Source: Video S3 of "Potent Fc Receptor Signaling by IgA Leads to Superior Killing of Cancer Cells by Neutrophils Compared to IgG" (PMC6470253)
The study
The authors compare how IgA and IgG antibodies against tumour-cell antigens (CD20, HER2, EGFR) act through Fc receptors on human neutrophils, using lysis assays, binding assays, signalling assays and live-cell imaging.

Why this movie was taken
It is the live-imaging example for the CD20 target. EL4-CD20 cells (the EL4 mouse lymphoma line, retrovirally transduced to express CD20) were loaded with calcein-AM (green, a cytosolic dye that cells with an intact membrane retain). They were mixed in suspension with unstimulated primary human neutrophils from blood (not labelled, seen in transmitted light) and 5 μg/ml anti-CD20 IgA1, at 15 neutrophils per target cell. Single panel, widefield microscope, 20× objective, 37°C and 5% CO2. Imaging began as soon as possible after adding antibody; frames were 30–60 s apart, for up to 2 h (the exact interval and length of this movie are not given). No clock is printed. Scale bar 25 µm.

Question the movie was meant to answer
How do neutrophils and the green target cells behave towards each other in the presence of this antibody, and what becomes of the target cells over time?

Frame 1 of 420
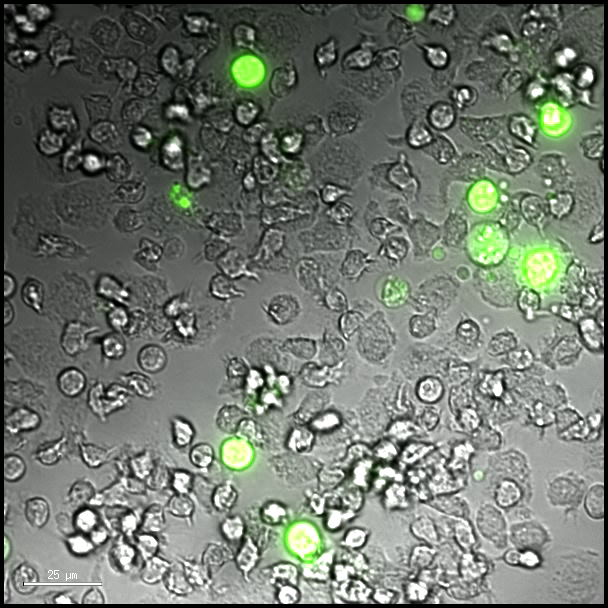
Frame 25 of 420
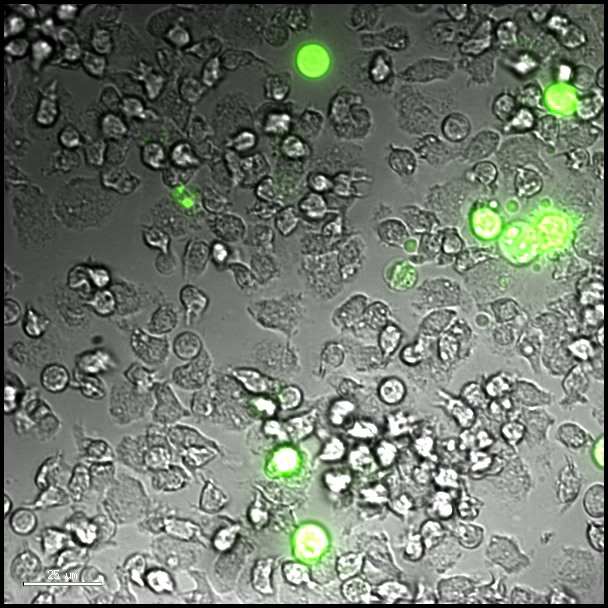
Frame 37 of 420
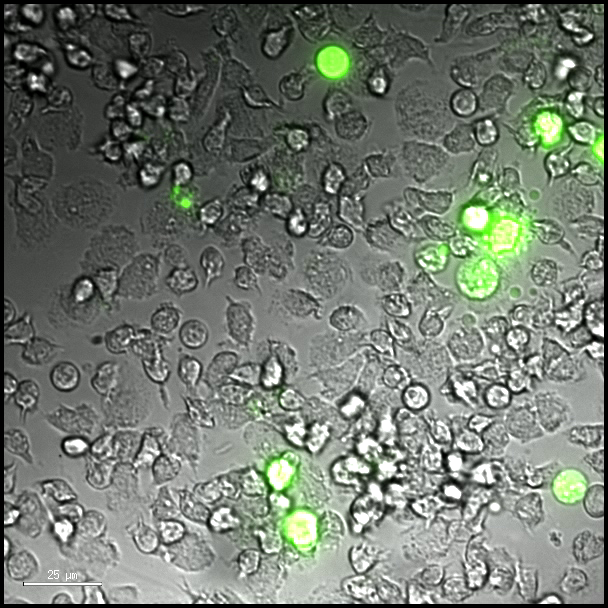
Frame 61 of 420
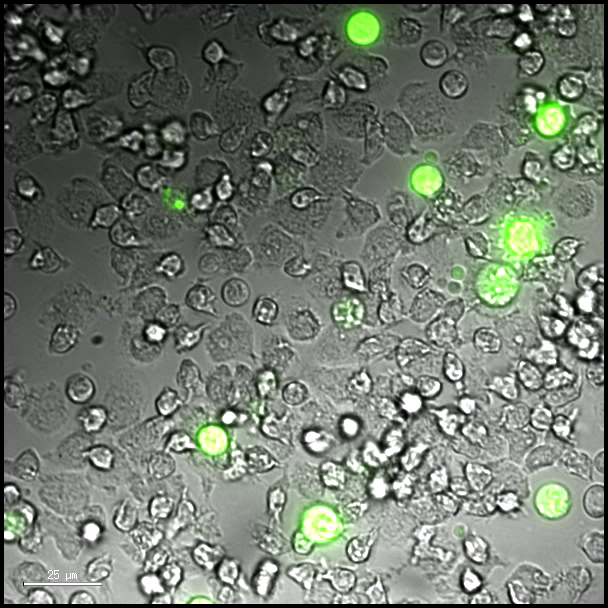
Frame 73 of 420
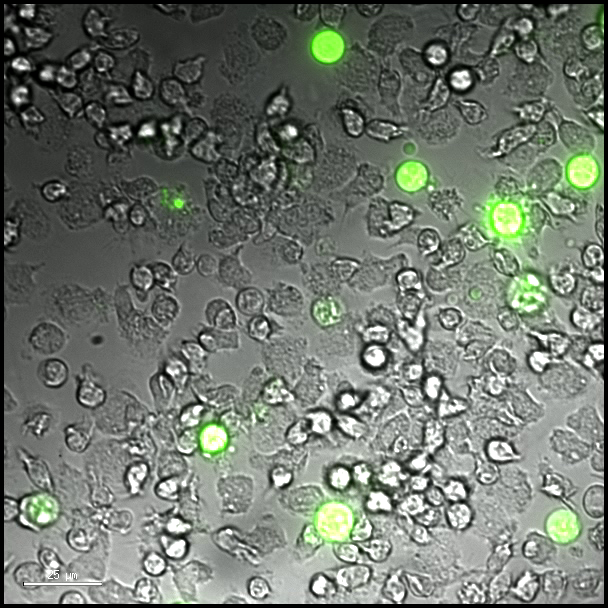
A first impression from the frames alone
One target keeps a calcein-filled radial fringe, then slowly loses it while surviving. Seen: only this target has long radial, beaded, calcein-positive strands. They are most striking around frames 72-103, change length repeatedly and are nearly gone by frames 384-420, when the body is rounder and smoother but still bright. Inference: dye-containing strands mean cytoplasm-filled membrane tubes. They could be tethers pulled by neutrophils, retraction fibres or blebs. Net shortening with survival would fit progressive trimming with resealing, or simple detachment and rounding. The fringe's presence at frame 1 leaves its origin open.

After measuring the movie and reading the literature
Bright tumour cell loses its fuzzy green fringe
One very bright tumour cell among neutrophils starts with a beaded, hair-like rim that fades over about 50 minutes while the cell keeps its dye, but the video cannot show whether the outer beads contain that dye, what made the rim, or how much of the fading is just dimming.

The tests that would settle this cannot be run: there is no target-only or antibody-free movie, no membrane dye and no death or repair marker. The one direct test of dye content that could be run came out against it. Outer beads are no greener than neighbouring points at the same distance from the cell, while synthetic dye beads put through strong compression were recovered. That control is approximate, and the inner fringe is saturated.

What is seen is one cell, 1 of 7 bright targets fully in view at the start. The file holds 70 distinct images, 45 s apart by Figure S1, about 52 minutes. Following the cell through all of them shows beads and short radial strands around it from the first frame, clearest at about frames 43-115, and visible in near-transmitted light as well as green. By the last images the rim is nearly gone and the cell is still bright. Other targets lose their dye abruptly, one of them between frames 73 and 79.

Green extent beyond the edge falls from 16 to 1.3 px, about 5 to 0.4 um. Much of that may be dimming. The glow around the cell falls 3.8-fold, a smooth control target dims 2.1-fold, and fine structure divided by glow does not fall at all. Contour roughness does not fall steadily, and a radial-orientation index failed even where strands are visible. Focus shares the slow trend but not its fluctuations. The recentred cell radius stays at 16-17 px; a cruder measure was larger in the earliest frames. I accept some real thinning of the rim because it is evident to the eye in transmitted light, not because the numbers prove it.

My preferred account is contact-related projections or fibres between one very bright target and the thin neutrophils around it, fading through lost contacts and dimming together. Tinting of ordinary neutrophil granules by the cell's glow is a serious rival. Which cell makes the strands, and why they vanish, is untested. Trimming with resealing fits known biology, but no strand was seen to be cut or carried off.

The full fringe was found in none of four other movies, none of them CD20; one A431 target in S4 has a weaker partial rim. Figure S1A shows this very cell, unmarked, and the passages read describe trogocytosis-like interactions but not the rim. What remains new is an appearance in a single cell, of modest interest.

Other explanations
1. Mostly optical: glow from a saturated cell tints granules and ruffles of neutrophils lying beside or beneath it, and fades as the dye dims (0.3). For: outer beads not greener, negative B versus G-B correlation, flat structure/glow ratio, control dims too. Against: basal green spikes, strands arranged radially to the eye in transmitted light.
2. The target's own retraction fibres or microvilli, unrelated to antibody, lost by detachment and rounding (0.15). For: present at frame 1. Against: EL4 grows in suspension (established knowledge); the other 6 bright targets in frame 1 lack it.
3. Trogocytic trimming with membrane repair (0.1). For: green traces remain at a neutrophil cluster after another target lysed; repair is known to resist trogoptosis. Against: no cut strand, no carried-off bead, no clear body shrinkage, no repair or death marker.
4. Focus change alone (<0.05): score falls about 7%; raw correlation 0.41 is a shared trend and is absent after detrending.
5. Blebbing before death (<0.05): cell intact at the end.

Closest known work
Nearest opened: PMC6470253 itself (same movie; trogocytosis-like killing suggested; fringe visible in Figure S1A but not described). PMC9319280 (opened, passages): review; neutrophils take small pieces of opsonised target membrane through Mac-1, and targets can resist trogoptosis by exocyst-linked repair; same process, no fringed survivor in those passages. PMC3022012 (opened, part): live microscopy of macrophages trogocytosing rituximab-coated B cells; reversible uropods captured, submicron puncta internalised; same antigen, but macrophages, IgG and one polar uropod. PMC10742634 (opened, passages): neutrophil trogocytosis by membrane dye and flow cytometry, no strands. Abstract openings only: PMC8230032 (neutrophil tethers), PMC11838726 (target tension and macrophage trogocytosis). Seven searches found no description of this appearance. What is left as new: only the appearance and fading of an all-round rim on one surviving target; no mechanism.

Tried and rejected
Automatic brightest-blob tracking lost the target; replaced by seeded tracking checked by eye. G-B bead counts were contaminated by touching cells and chroma blocks. Threshold body area follows glow. Simple bead stacking lacked same-radius matching and was redone. A radial-orientation index in transmitted light was at the random level throughout; it also missed the strands visible at frames 49-103, so it neither supports nor refutes them. Late contour roughness may be contaminated by neighbours.

